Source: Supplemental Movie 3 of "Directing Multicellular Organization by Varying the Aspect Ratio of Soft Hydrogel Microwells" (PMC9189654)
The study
The authors mould small wells into hydrogels of different stiffness, seed human umbilical vein endothelial cells (HUVECs) on them, and test how stiffness and the three-dimensional shape of the well affect where the cells settle. No adhesive protein pattern is printed on the gels.

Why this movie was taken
Most of the study uses regular arrays of simple wells. Here the well is a custom design, the letter E, from a gel patterned with the word CELL. The gel is soft (label: 2 kPa). No drug treatment is mentioned for this movie. It is a single panel of greyscale transmitted-light images with no fluorescent marker visible. The white line traces the letter E and appears to be a drawn outline of the microwell; it is not a cell structure. The printed clock (h:m) runs from 00:30 to 20:30 over 81 frames, so about 15 min per frame if evenly spaced; it probably counts from seeding, but this is not stated. Scale bar 100 µm.

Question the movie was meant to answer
How do the positions, shapes and arrangement of the cells change over time in and around a microwell of this shape?

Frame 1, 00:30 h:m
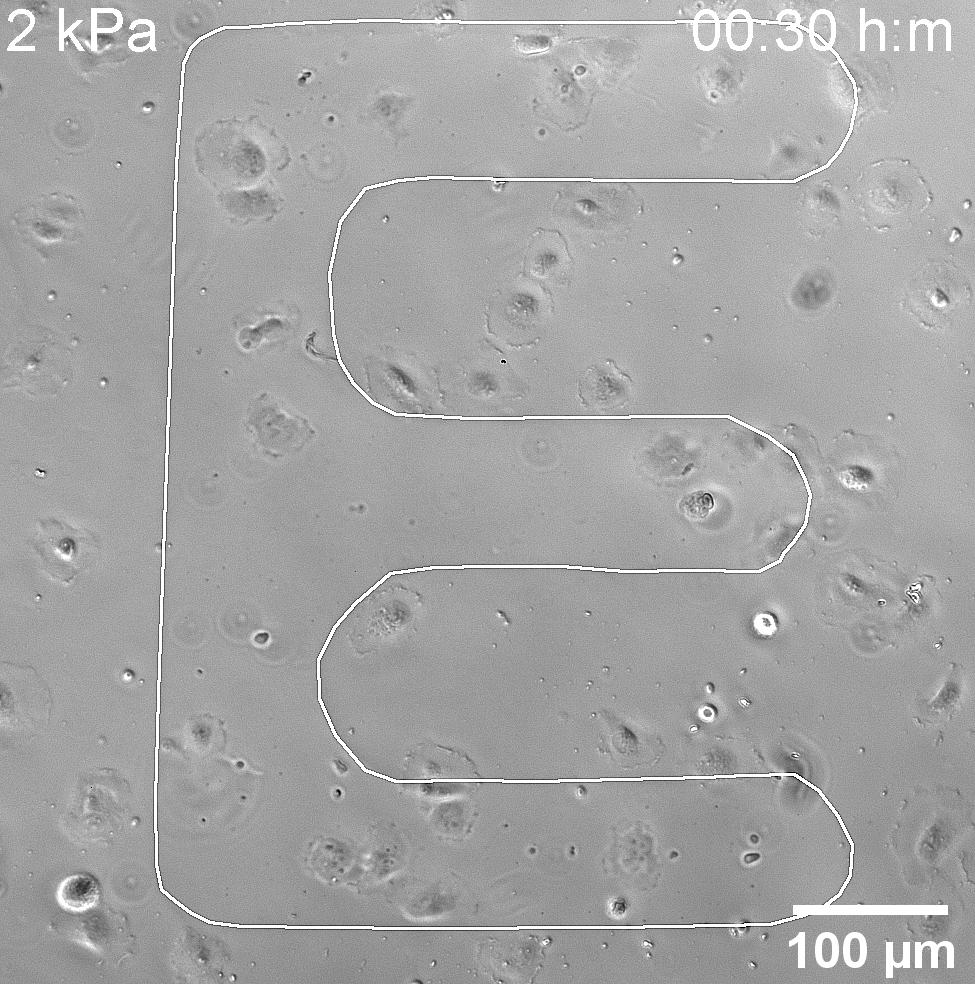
Human umbilical vein endothelial cells are settling on a soft hydrogel moulded with an E-shaped well; the drawn outline marks its border. In a vessel these cells form a flat, continuous lining. On a gel they grip the surface through integrins, push out actin-driven lamellipodia and pull with actomyosin. In other work, soft gels resist this pull weakly, generally limiting adhesion growth and spreading, and neighbouring cells can sense one another's traction through the deformed gel. With no printed adhesive pattern, any later preference for the well would probably reflect its geometry, through walls, edges or curvature, or cell-cell contact, although gravity or uneven seeding could also contribute.

At the start, the population is sparse and mostly attached. Many cells have already flattened into broad, roughly round shapes, with thin, ruffled margins around a thicker, granular nuclear region, so they are spreading in many directions without a strong common axis. A few remain rounded and refractile, either still attaching or unhealthy. Most cells are single, with a few touching pairs and small groups. They lie inside the letter, between its arms and outside it, with no clear preference for the well: a scattered starting point against which migration and assembly can be judged.

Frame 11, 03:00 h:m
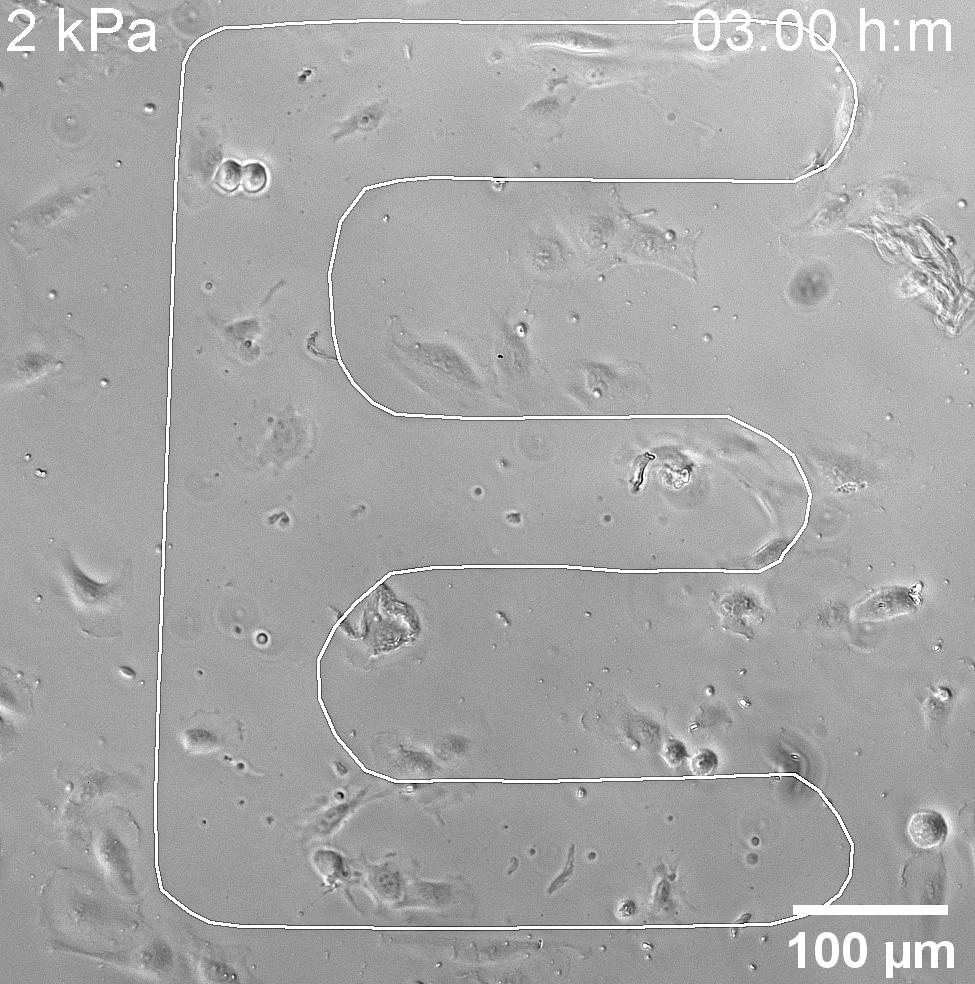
The endothelial cells have moved from all-round spreading to polarised migration. Many round margins have given way to spindle or fan shapes with a broad front and narrow tail, probably as Rac-driven protrusion concentrates at one end and actomyosin retracts the other. The long axes point many ways across open gel, but at the ends of the upper and middle arms, and along the top edge, a few cells lie stretched along the border. This is a first hint of contact guidance by the wall; cells remain abundant outside, so the well is not yet clearly enriched.

Some cells are probably dividing: a spread cell in the upper spine and another beside the lower arm have each been replaced by paired round bodies, and a third, outside that arm, has rounded up. Conversely, a refractile cell between the middle and lower arms stayed round for about two hours, then ruffled and flattened by 03:00, so it was probably a late attacher, not a dying cell.

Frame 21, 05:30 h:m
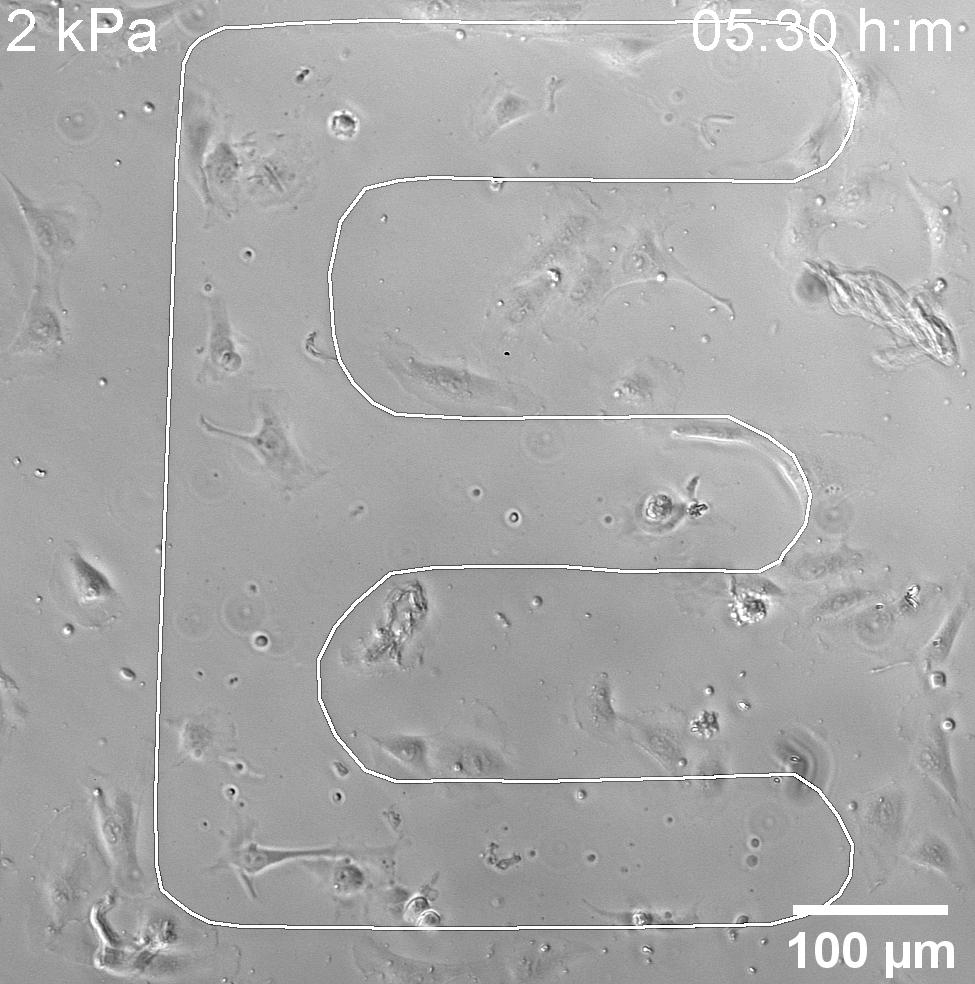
The endothelial cells are still dividing and migrating as individuals, and the well wall steers some of them without holding them all. At the middle arm's tip, cells alternately fan out and flatten against the curve. By 05:30 one forms a thin arc along its upper side, while cells at its lower corner seem to have crossed to the outside. Probably the wall favours adhesions and actin bundles along its length, but contacts on this soft gel turn over easily. Cells also remain along the upper arm's tip, yet many still occupy the surrounding gel, so the well is not clearly enriched.

The upper-spine pair was flat by 03:15, supporting division; its apparent daughters lie beside a neighbour now stretched along the wall. A cell at the lower arm's base rounded by 04:45 and looks paired at 05:30, probably dividing close to the wall. Bubbly rounding need not mean mitosis or death: another lower-arm cell bubbled from 04:15 to 05:00, then flattened again by 05:30. A spindle cell in the upper arm has been round and bubbly since 04:15, so its fate is open. In the spine, a formerly round cell has polarised, extending a long process.

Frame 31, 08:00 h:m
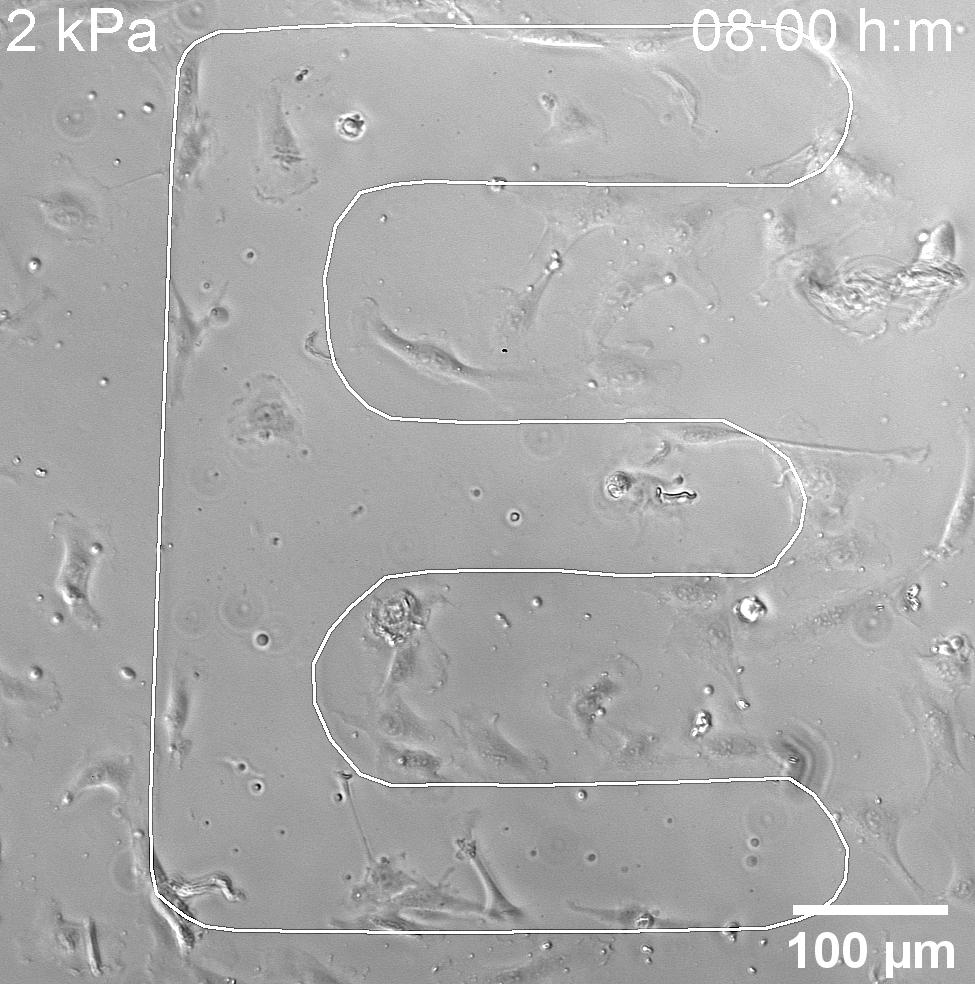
The well wall now captures cells on more of its length. By 08:00 cells in the spine that had been free have reached the straight wall and lengthened along it: two stacked in the upper corner, one at mid-height, and one lower down that turned through roughly a right angle. Others lie along the top edge and the lower arm's base. Probably random crawling brings cells to the wall, where adhesions and stress fibres then last longest parallel to it.

Capture remains incomplete. The middle arm's arc-shaped cell fanned out, then sent a long process across the border, and a cell at the upper arm's tip also straddles it. One of the upper-spine cells has moved away from the wall, and many cells remain outside.

Between the lower two arms, a spread cell rounded at 06:15 and was flat by 06:45; an extra cell nearby suggests division. The upper arm's round cell has stayed round for nearly four hours, making normal mitosis unlikely and arrest or dying more plausible.

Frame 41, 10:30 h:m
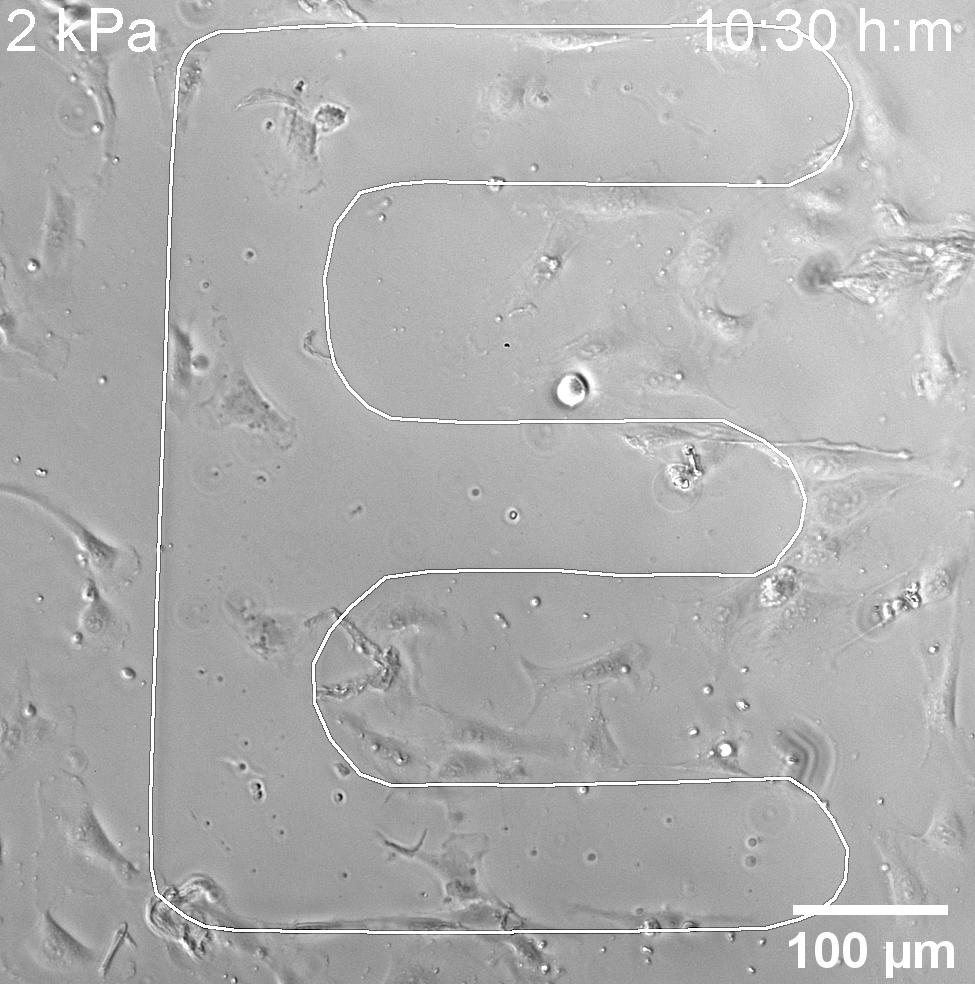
The endothelial cells exchange so freely between wall and open gel that the spine has lost wall cells while the lower arm's base has gained a line of them. At the base, cells that lay as short separate bodies form a thin, nearly continuous line by 10:30, probably because parallel adhesions and stress fibres reinforce one another, perhaps with end-to-end contact. One base cell also held a thin strand to the arm's opposite wall from about 08:30 to 10:00, so a cell can pull between two walls before letting one go.

Capture is still reversible. Cells now lie close to the wall along only about a sixth of the spine, against a third at 08:00. The lower-spine cell began to peel off soon after 08:15, kept a trailing process near the wall until about 10:00 and crept toward the inner border; the upper cell of the corner pair crossed to the outside at about 08:30. In the middle arm, a cell shifted toward the tip with attached debris, while the long process across the border persisted.

Between the upper arms, a spread cell rounded by 10:00, and just outside the upper arm's tip another became a pair by 10:15, both probably in mitosis. The upper arm's long-rounded cell re-spread at 08:15 and joined a neighbour by 08:45, so it had not died; a round body beside that neighbour at 10:30 is probably the same cell again.

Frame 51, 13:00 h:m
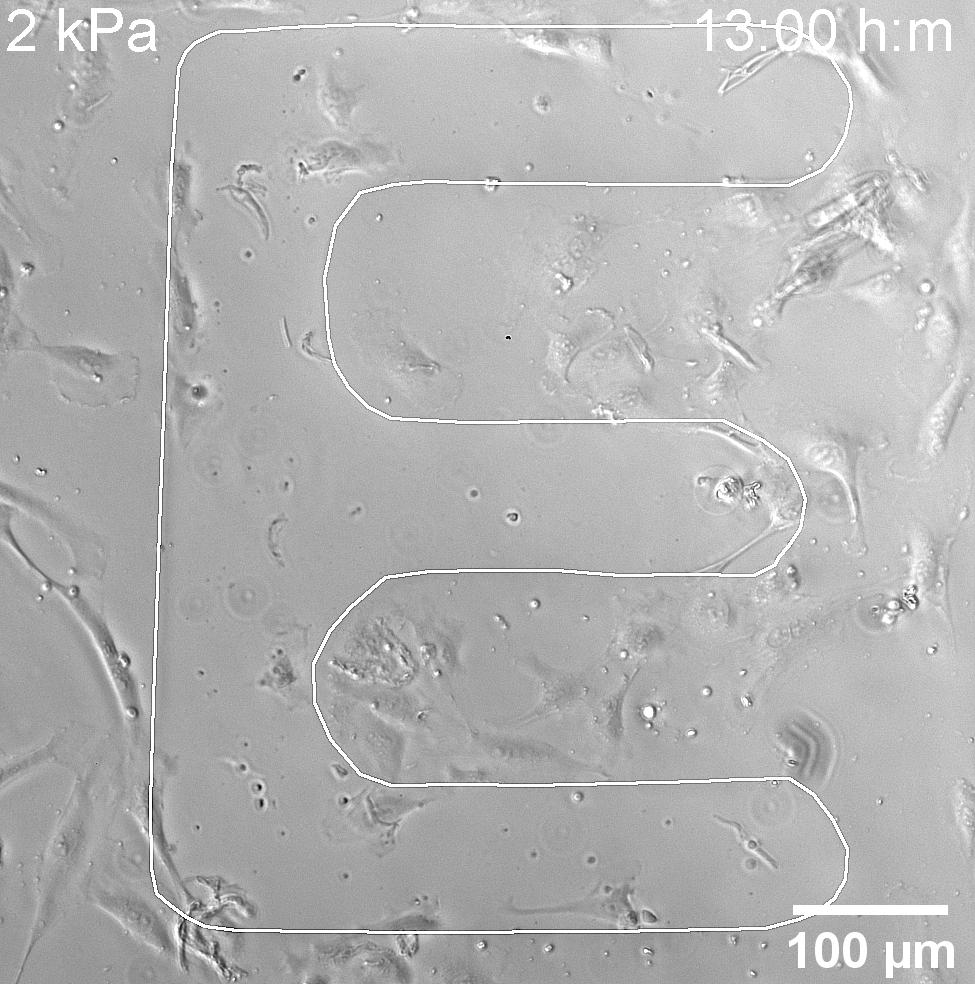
Wall contact now accumulates on the spine while it dissolves elsewhere. By 13:00 cells lie close to the wall along roughly half of the spine, up from about a sixth at 10:30. The broad free cell, after touching a wall-bound neighbour at about 10:45, reached the wall by about 12:15 and narrowed along it, so cell-cell contact as well as the wall may have drawn it in. The upper-corner cell slid roughly 60 µm down the wall, suggesting that the wall guides crawling as well as shape. A further cell, apparently from outside, appeared at the lower corner from about 11:45 and now lies along the lower spine.

Elsewhere holds were lost. The lower arm's base line broke up, leaving separate cells. The middle arm's tip cell gave up its process across the border by about 11:15, then spread within the curve; by 13:00 it braces across the tip, with thin extensions along both sides. Probably weakly anchored protrusions on open gel fail, while adhesions along a wall last longer.

Outside, spindle cells have extended toward the lower spine, perhaps touching end to end. The rounded cell between the upper arms was replaced by flat cells by 11:00, supporting mitosis. The upper arm's round body flattened by 12:45 after about two hours, with no pair seen, so its rounding was reversible. Many cells remain outside the well.

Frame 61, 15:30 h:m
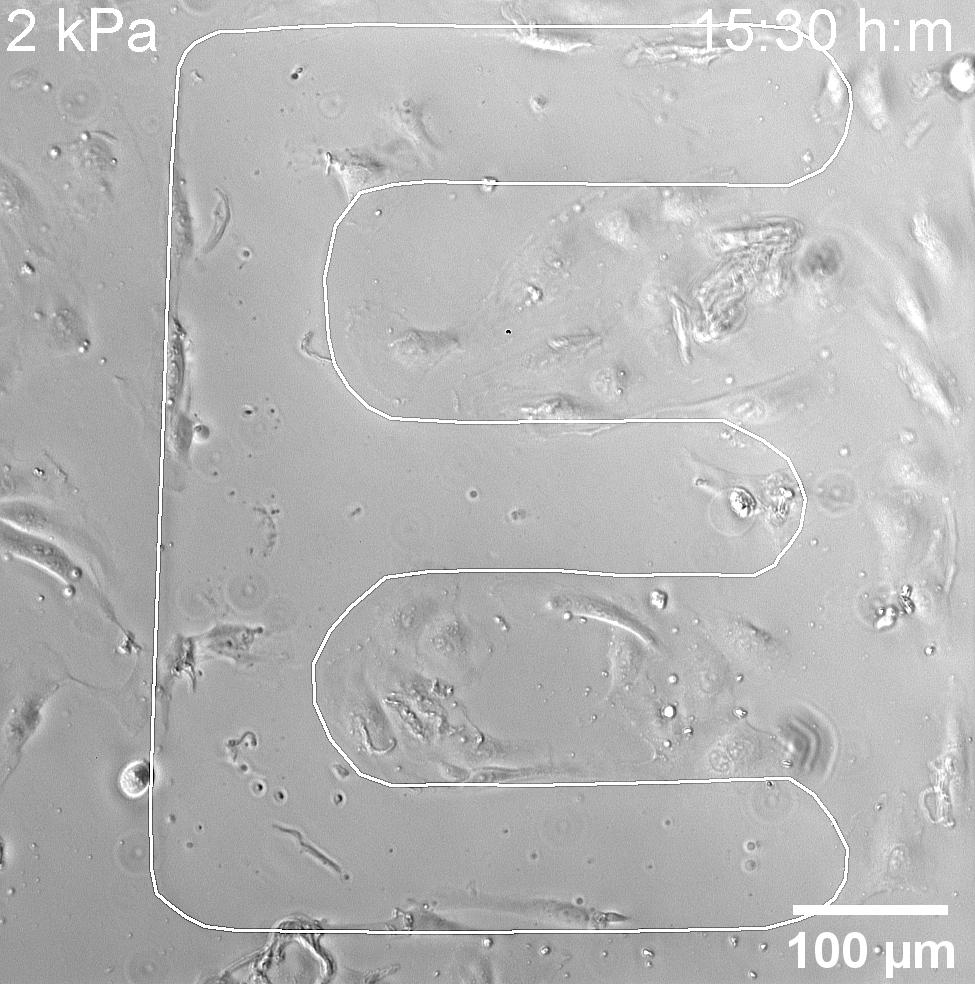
The endothelial cells inside the letter keep filling the spine's wall, leaving much of the floor bare. The three cells in file along the upper and middle spine, in place since 13:00, still hold at 15:30, and cells now lie close to the wall along nearly 60% of the spine. Lower down, the free cell has shifted toward the wall and meets another that has moved up it. At the lower arm's base, separate cells have realigned into a long, thin line. Probably wall adhesions slow escape more than they prevent it, so wandering cells spend longer there.

Guidance also works from outside: a fan-shaped cell beside the middle arm moved around its tip, briefly straddling the border, and stretched along the arm's upper edge by 14:45. Within the tip, the bracing cell lost its thick lower extension by 14:00 and kept only a thinner one for a while, so the curved hold did not last.

Between the upper arms, a spindle cell rounded in place by 14:30, became paired round bodies at 14:45 and was no longer round by 15:00, which is strong evidence of division with rapid re-spreading. A newly rounded cell outside the lower spine could be dividing or detaching. Cells remain plentiful outside.

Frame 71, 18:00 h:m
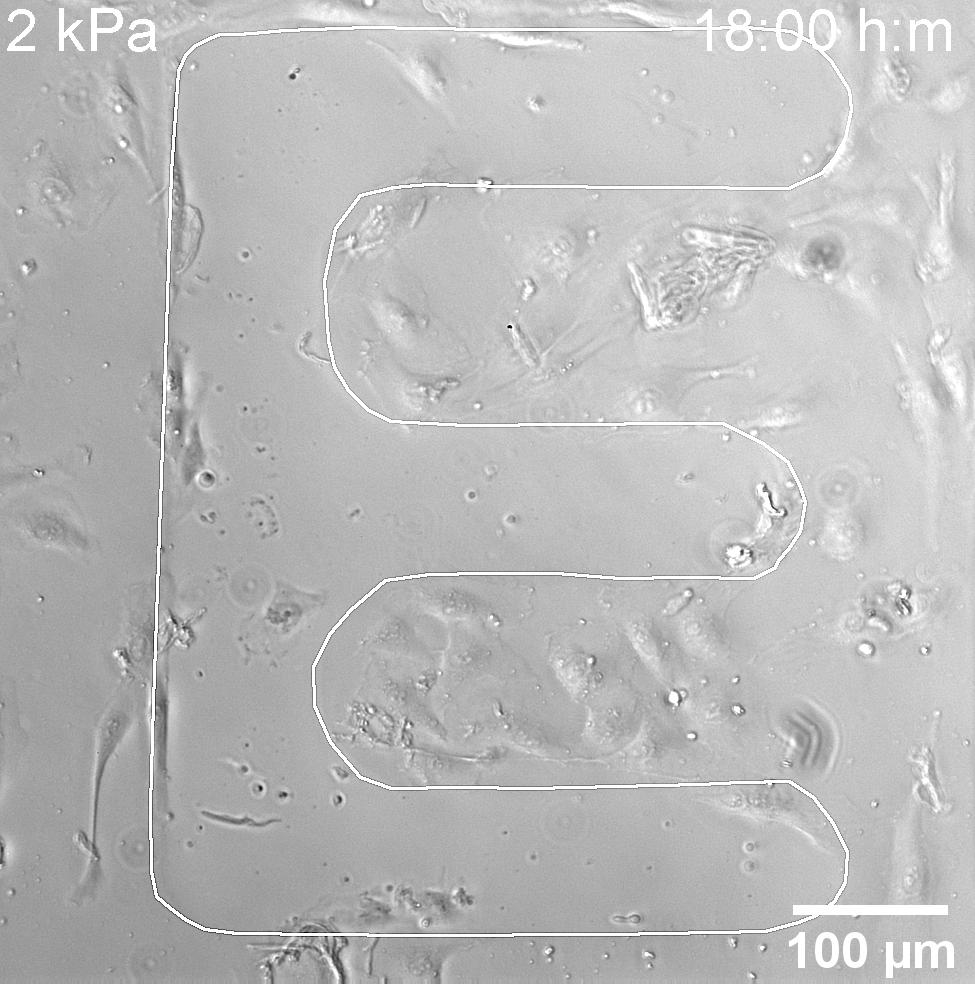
The endothelial cells now occupy most of the spine's wall, even as they keep crossing the border both ways: cells lie close to it along about 80% of its length, against nearly 60% at 15:30. In mid-spine a cell rounded at 17:15 to 17:30; two bodies lay in line at 17:45 and elongated along the wall by 18:00, so a division probably added a cell there. In other cells, the adhesion pattern before rounding sets the division axis (PMC4910015). Outside the lower spine, the bright round cell had become darker spreading bodies by 16:00, favouring division over death; a cell, possibly a daughter, straddled the border there at 16:30 and lay stretched inside it by 17:30.

Other contacts were lost. A lower-spine cell has returned to open floor, the upper arm's inner-corner cell left for the gap between the arms by 17:30, and the lower arm's base line has contracted into a ragged cluster. At the middle arm, a cell from outside appears to have bent inside the curve around 16:15 and withdrawn, while the resident tip cell lost its inward process and followed the curve by 17:30. In the other direction, a broad cell crossed from the gap into the lower arm near its tip between about 16:15 and 18:00.

Between the lower arms, a cell rounded by 16:00, was paired at 16:30 and flat by 16:45, supporting division. Flat neighbours there now appear more closely packed, perhaps in contact.

